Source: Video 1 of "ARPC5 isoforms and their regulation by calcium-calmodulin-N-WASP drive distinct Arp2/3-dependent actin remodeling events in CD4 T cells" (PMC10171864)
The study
The authors activate Jurkat CD4 T cells in several ways, film filamentous actin (F-actin) in the nucleus and at the cell periphery, and test which parts of the actin-nucleating Arp2/3 complex are involved.

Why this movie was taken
It is the solvent control (DMSO) for cells treated with the Arp2/3 inhibitor CK869. The T cell (gray) is a Jurkat cell stably expressing nuclear lifeact-GFP, an F-actin reporter; the paper notes that it also labels cytoplasmic F-actin. The B cell (magenta) is a Raji cell, stained with a far-red cell dye and loaded with the superantigen SEE, which cross-links MHC II on the B cell to the T cell receptor. B cells were dropped onto T cells plated on poly-lysine-coated glass during imaging. Live spinning-disc confocal, 60x oil objective, 37°C, one panel. The printed clock runs from 00:00 to 25:00, taken as min:s; the paper gives the interval as 70 s in one place and 30 s in another. Scale bar 10 µm.

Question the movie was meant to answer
Does the F-actin signal in the T cell change when it meets the B cell, and if so where and when?

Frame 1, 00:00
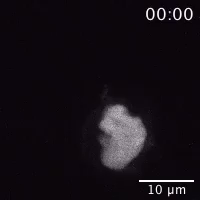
A Jurkat T cell is resting on poly-lysine before it meets its partner, a Raji B cell carrying the superantigen SEE. When the two touch, SEE will tie MHC II on the B cell to the T cell receptor. In T cells generally, receptor signalling then recruits nucleation-promoting factors that switch on Arp2/3, which builds branched F-actin at the contact, the immune synapse; activated CD4 T cells can also assemble short-lived filaments inside the nucleus. Lifeact-GFP, directed to the nucleus here, can report both pools. Because only DMSO is present, Arp2/3 should be fully available.

For now no B cell is in view, so this is the unstimulated baseline. The reporter fills a nucleus roughly 12 µm long, deeply indented on one side, as Jurkat nuclei often are. The signal is even and grainy, with no filaments or bright rim; it is probably mostly free probe or probe bound to actin monomer, so brightness alone is not a measure of F-actin. The cytoplasm is nearly dark, but a faint strand a few micrometres long stands off one end of the nucleus, probably actin in a thin surface protrusion. Little peripheral F-actin is detectable in this plane, so a contact-induced rise should stand out.

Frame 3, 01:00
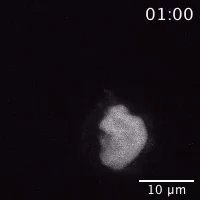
The T cell is still unstimulated, with no B cell in view, and its only clear activity is at the surface. The faint actin strand beyond one end of the nucleus has changed shape within a minute: it now leans, its tip sits about 1 µm closer to the nucleus, and its base spreads into a dim haze with a second weak patch beside it. This fits a protrusion or small ruffle whose filaments turn over without receptor signalling, although a flexible protrusion swinging through the thin optical section would look similar.

The nucleus keeps its deep indentation and even reporter signal, with only slight changes in outline and no filaments. A barely visible cell edge lies about 3 µm out from the indented side, so cytoplasm surrounds the nucleus there with little detectable F-actin. The baseline therefore includes modest peripheral movement; a contact response would have to exceed it.

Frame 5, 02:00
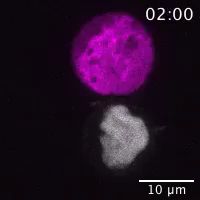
The Raji B cell has landed beside the T cell, so SEE can now start bridging MHC II to the T cell receptor. The B cell, about 15 µm across, settled within the last minute next to the end of the nucleus where the actin strand stood, and its edge covers where the strand's tip was. That strand is no longer visible; it was probably pushed aside, retracted or moved out of plane, leaving only a weak patch beside the junction.

The B cell's edge is flattened facing the T cell, about 2 µm from the nucleus. This suggests the membranes already touch, though the T cell membrane is not resolved there. Lifeact-GFP shows no clear F-actin band in the gap and no filaments in the nucleus, so any receptor signalling has not yet produced detectable assembly. A new faint strand on the T cell's flank, away from the contact, resembles the earlier baseline protrusion and need not be a response.

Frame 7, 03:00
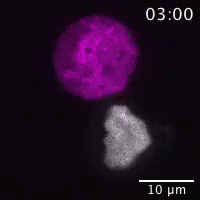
The B cell is still settling against the T cell, and the pair appears to be holding together without yet forming an F-actin-rich synapse. The B cell has slid or rolled about 3 µm sideways, yet it stays about 2 µm from the same end of the T cell nucleus. Its flattened face has tilted to keep facing the T cell, which supports real membrane contact, probably through early adhesion and SEE bridging, more than chance proximity. Lifeact-GFP still shows no band in the gap.

In the T cell, the weak patch beside the junction is gone and the flank strand has blurred into a faint haze, so peripheral actin remains within its baseline flux. The nucleus has become more angular on the side of that haze, and a small bright spot has appeared in the lobe nearest the B cell. This could be a first local actin assembly, but one small spot could also be noise or a fold of the nucleus, so it needs to persist or grow to count as a response.

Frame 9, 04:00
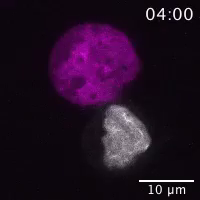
The T cell now appears to be assembling actin in or on its nucleus, about two to three minutes after the B cell landed. The spot seen a minute ago in the lobe nearest the B cell has extended into a streak, and further bright lines follow the nuclear margin to the far corner of the flank, with weaker ones near the indentation and at the opposite end. Such persistence and spread favour real filaments over noise. In other work on CD4 T cells, receptor signalling raises calcium and drives rapid Arp2/3-dependent nuclear actin assembly, which probably applies here. Lines at the margin could instead be perinuclear actin or envelope folds, which one optical section cannot exclude.

The B cell has moved about 1 µm closer, and its near face is now concave, probably moulded around the T cell's unlabelled cytoplasm. The T cell's rounded edge is faintly visible beside the indentation, but the contact still lacks an F-actin band, so the nuclear signal is changing first.

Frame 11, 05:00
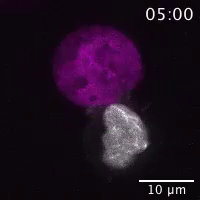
The T cell is now adding F-actin at its surface where it meets the B cell, while the nuclear filaments lengthen. Faint lifeact-GFP patches have appeared on both sides of the lobe that abuts the B cell: one at the junction beside the indented side, the other in the concave face of the B cell. This is the first peripheral signal of the movie to flank the contact, and it probably marks early protrusions spreading over the B cell through receptor-driven Arp2/3 branching. It is still weak and discontinuous, not a synaptic band. A short strand on the flank and a speck at the far end resemble baseline protrusions.

In the nucleus, the streak now runs as a nearly continuous line of about 6 µm from the contact-facing tip along the flank, and the far corner has sharpened into a bright point. A third minute of persistence and growth strengthens the case for filament assembly, although a fold in the envelope could contribute, because the nucleus is also changing shape. Its tip now almost touches the B cell edge, so little cytoplasm separates them there.

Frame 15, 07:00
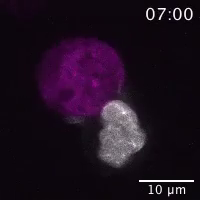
The T cell is now spreading its actin-rich edge over the B cell, while the long nuclear filament signal fades. The two lifeact-GFP patches flanking the contact have become a crescent about 4 µm long under the B cell and a thin line along its opposite side. Their separation has grown from roughly 7 to 10 µm, with no bright band between them. In other T cell synapses, Arp2/3-driven lamellipodia form an outer actin ring around an actin-poor centre; cut by one optical section, such a ring would give two arcs like these. The B cell has shifted about 3 µm, mostly in the last minute, but the arcs stay on its edge, favouring attachment over chance overlap.

In the nucleus, the flank line was still sharp at 06:00 but is now a bright spot with short streaks, and the far-corner point has dimmed. This probably reflects filament disassembly, although the nucleus has also rounded its contact-facing lobe and narrowed behind it, so tilting or unfolding could contribute.

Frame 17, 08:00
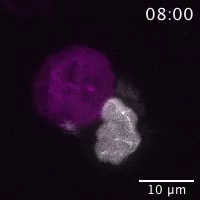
The T cell is rearranging its nuclear filament-like signal without regaining the level of 06:00, while it remodels its actin-rich edges around the B cell. The bright spot in the contact-facing lobe now continues as a beaded line of about 4 µm along the flank. A new line of about 3.5 µm crosses the nuclear interior from the far corner, and a streak has sharpened at the opposite end. The total area of bright nuclear lines is much as at 07:00, a little over half of what it was at 06:00. So part of the nuclear pool has probably disassembled and the rest is turning over, although movement through the optical section could also exchange one line for another. The interior line argues against purely perinuclear actin, but the nucleus has become more lobed, so a deep envelope fold remains possible.

At the surface, the B cell has shifted about 2 µm, and the actin crescent beneath it has moved along, becoming more compact and finger-like. On the opposite side, the thin line has given way to a broad, faint haze reaching back toward the flank, probably a lamella or ruffle. Peripheral F-actin is now rising clearly above anything before it, yet the centre still lacks a bright band.

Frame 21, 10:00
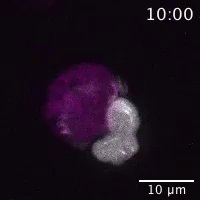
The T cell is spreading a sheet across the face of the B cell, and its nucleus is deforming with the contact. The B cell has moved about 3 µm along the T cell and now lies against the side of the contact-facing nuclear lobe, which has rounded above a waist of 4–5 µm. Adhesion and actomyosin forces probably press the cells together.

The broad flank haze has become a compact actin patch at the junction, after showing finger-like streaks at 09:00. The opposite crescent now lies inside the B cell's outline as a bright tip with a tail. A faint arc of lifeact-GFP joins the two over the B cell, and weak signal continues from the tip toward the far nuclear lobe, so the earlier separate patches are becoming one loop around an actin-poor middle. The area of the T cell visible in this plane has grown by about 15% since 09:00. This is most simply a lamella spreading over or under the B cell, although the B cell's changing interior suggests that it is also rolling.

Nuclear lines persist but are rearranged: a curved one in the rounded lobe, weaker ones beyond the waist. The line that crossed the interior at 08:00 lay near this developing constriction, so an envelope fold is now more plausible for it.

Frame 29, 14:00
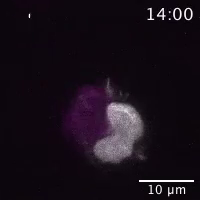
The T cell built a continuous F-actin rim around its sheet on the B cell, then lost most of that rim while the sheet itself stayed. The faint loop of 10:00 strengthened into one scalloped arc by 12:00, roughly 9 µm across, running from the junction around an actin-poor interior. Only the T cell carries lifeact-GFP, so this is its leading edge, probably driven by Arp2/3 branching; it supports the ring proposed at 07:00. Peripheral signal peaked then. By 13:00 only a patch and a spike remained, and now a 3 µm strand stands at the junction, with a small patch on the T cell's opposite flank. Yet weak lifeact-GFP still fills the area the arc enclosed, at its earlier level and about twice background, and its margin has drawn back by only about 1–2 µm. The rim filaments have therefore probably disassembled or tilted out of plane, while T cell cytoplasm still covers the B cell.

The B cell's profile has shrunk from about 14 to 11 µm, so this plane probably cuts nearer its cap as it rises or rolls. Its dimming says less, because a stationary B cell in the CK869 companion movie also fades strongly.

In the nucleus, a broad line persists but weakens in the contact-facing lobe, and the other lobe has lost its streaks. The nucleus curves around the B cell, so filament turnover and envelope unfolding both remain possible.

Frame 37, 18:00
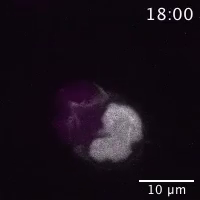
The T cell has rebuilt an F-actin rim on the sheet it was already holding against the B cell, so its synaptic edge assembles and loses filaments in episodes. From 14:00 to 16:00 the junction strand collapsed into a ragged, fading patch, the opposite-flank patch vanished, and peripheral F-actin fell to roughly a tenth of its 12:00 peak. Even then, weak lifeact-GFP still filled the area over the B cell, so T cell cytoplasm had not left. By 17:00 short arcs had formed near the junction, and now a scalloped edge extends about 7 µm from it, then turns back in fainter pieces toward the far nuclear lobe. The outline of the sheet has hardly advanced meanwhile. This looks more like renewed actin nucleation along a standing margin, probably by Arp2/3, than a new sheet growing out. The B cell dye is about as bright inside the arc as beyond it, so the T cell's sheet and the B cell overlap in depth at this level.

In the nucleus, the broad line gave way by 15:00 to a bright spot at the flank margin, which lasted through 17:00 and is now dimming as a weak 3 µm line appears near the waist. Line signal is close to the resting level, so the nuclear response has largely subsided while the rim re-forms. The deepening indentation still leaves envelope folding possible for what remains.

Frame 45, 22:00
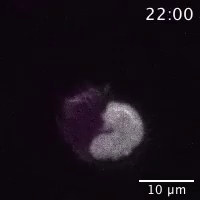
The T cell is spreading its sheet a little further across the B cell while the F-actin rim peaks and then thins. At 19:00 the scalloped edge clumped, and by 20:00 it had split into short arcs and finger-like spikes, some pointing away from the B cell. Peripheral F-actin was then highest since 12:00, at about half that earlier peak. The pieces merged into a ragged arc that is now smoother and dimmer, down by almost half since 20:00, even as the sheet's margin has moved out by about 1–2 µm. Fast Arp2/3 branching and disassembly probably sustain this: the rim's filaments turn over within a few minutes on a sheet that lasts much longer. The B cell dye has nearly faded around it. Bleaching probably explains much of this, as a stationary B cell in the CK869 companion movie fades to a similar extent, with some rise out of plane possible as well.

In the nucleus, the waist line vanished and a far-lobe spot came and went, while a curved line strengthened in the lobe first contacted. It peaked at 20:00–21:00, lengthening to about 5 µm, and persists dimmer. It is a smaller signal than the burst of 04:00–06:00. It lies inside the margin and lasted while the outer outline smoothed, which favours filaments there over a fold.

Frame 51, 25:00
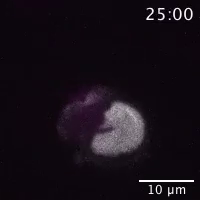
The T cell still holds its sheet against the B cell, and it has rebuilt part of the F-actin rim after another brief loss. The ragged arc broke into weak patches along the far edge by 23:00, when peripheral signal was about half that of 22:00. By 24:00 it had more than doubled again, as a diffuse band near the lobe first contacted, with a faint rim reaching toward the other lobe. Now the band has gathered into a patch of about 2 µm, joined at a notch to a dim, rounded edge. That edge bulges slightly further out over the B cell but no longer reaches the other lobe, where only a weak patch remains. The sheet is nearly as broad as at 12:00, so this is redistribution of rim actin and not general retraction. Arp2/3 branching and disassembly that differ along the margin could explain it, as could parts of the edge tilting out of plane.

In the nucleus, the curved line has dimmed, mostly in the last minute, and line signal is again close to the resting level, while the cleft persists and the outline is smoother. Filament disassembly is likely, though a fold remains possible.

In this control cell, then, nuclear signal rose first, one to three minutes after landing, peaked near 06:00 and largely subsided; peripheral actin followed and has kept remodelling for twenty minutes.

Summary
A T cell that meets superantigen on a B cell signals through its receptor. In other work, this drives Arp2/3 to build branched actin in the outer ring of the synapse (PMC4956410), and filaments form in the nucleus, perhaps as one of the earliest steps (PMC8375500). Here the resting T cell had an even nuclear lifeact signal and small surface protrusions (00:00–01:00). The Raji cell landed by 02:00. A nuclear spot appeared at 03:00 and spread into lines by 04:00. These lines were most extensive near 06:00, fell to about half by 08:00–12:00 and were near the resting level by 18:00; a weaker curved line returned at 20:00–24:00. Actin patches flanked the contact at 05:00 and became arcs by 07:00. The T cell spread a sheet over the B cell around 10:00, and its F-actin rim peaked at 12:00. The rim then faded to roughly a tenth by 16:00, although faint cytoplasm still covered the B cell, and it re-formed on this standing sheet by 18:00–20:00 and again at 24:00. Meanwhile the nucleus narrowed at a waist, curved around the contact, and ended smoother but deeply cleft.

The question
Largely answered for this cell. Yes, the F-actin signal changes after the B cell arrives, in two places and with different time courses. Nuclear lines came first (03:00–04:00, one to three minutes after landing) as a burst lasting about ten minutes. Peripheral actin followed at the contact from 05:00, peaked at 12:00, and rose and fell until 25:00. The peripheral response is the clearer one, because it far exceeds the baseline and follows the B cell. Nuclear filaments are likely: in the companion DMSO movie of a T cell falling on a stimulatory surface, unmistakable lines fill a rounded nucleus within about two minutes and fade later. Envelope folds remain possible for some lines here. In that movie, however, a peripheral actin fringe is visible before the nuclear lines, so the nuclear-first order is tentative. The distinct images here are one clock-minute apart, and the interval discrepancy leaves absolute timing uncertain. In the CK869 companion movie, the T cell beside its B cell shows no nuclear lines and no actin-edged sheet, only the thin even rim it had before. This fits Arp2/3 dependence, but it compares single cells and does not prove that receptor signalling was equal.

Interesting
1. The contact moved from one end of the nucleus to its indented side, where it faced a cleft at 25:00. The centrosome often sits in such an indentation, and in activated lymphocytes it loses Arp2/3 to the synapse and detaches from the nucleus (PMC4802043), so the T cell may have been turning it toward the contact. Low confidence, since the B cell may simply have rolled. Test: label centrosome and microtubules, and inhibit dynein.

2. A curved nuclear line recurred near the convex margin, away from the B cell (14:00, 20:00–24:00). Bending might strain the envelope there and promote or stabilise actin; a fold could look the same. Low to moderate confidence. Test: image lamin and a nuclear actin probe in 3D, and bend unstimulated nuclei mechanically.

3. The T cell's sheet stayed on the B cell while its F-actin rim faded and returned, with peaks at 12:00, 20:00 and 24:00. The synapse may therefore be held by adhesion while actin is rebuilt in episodes, and not by one stable ring. Moderate confidence in remodelling, low in true cycles, because the rim may tilt out of a single plane. Test: fast 3D imaging with a membrane marker and calcium reporter, with and without SEE.

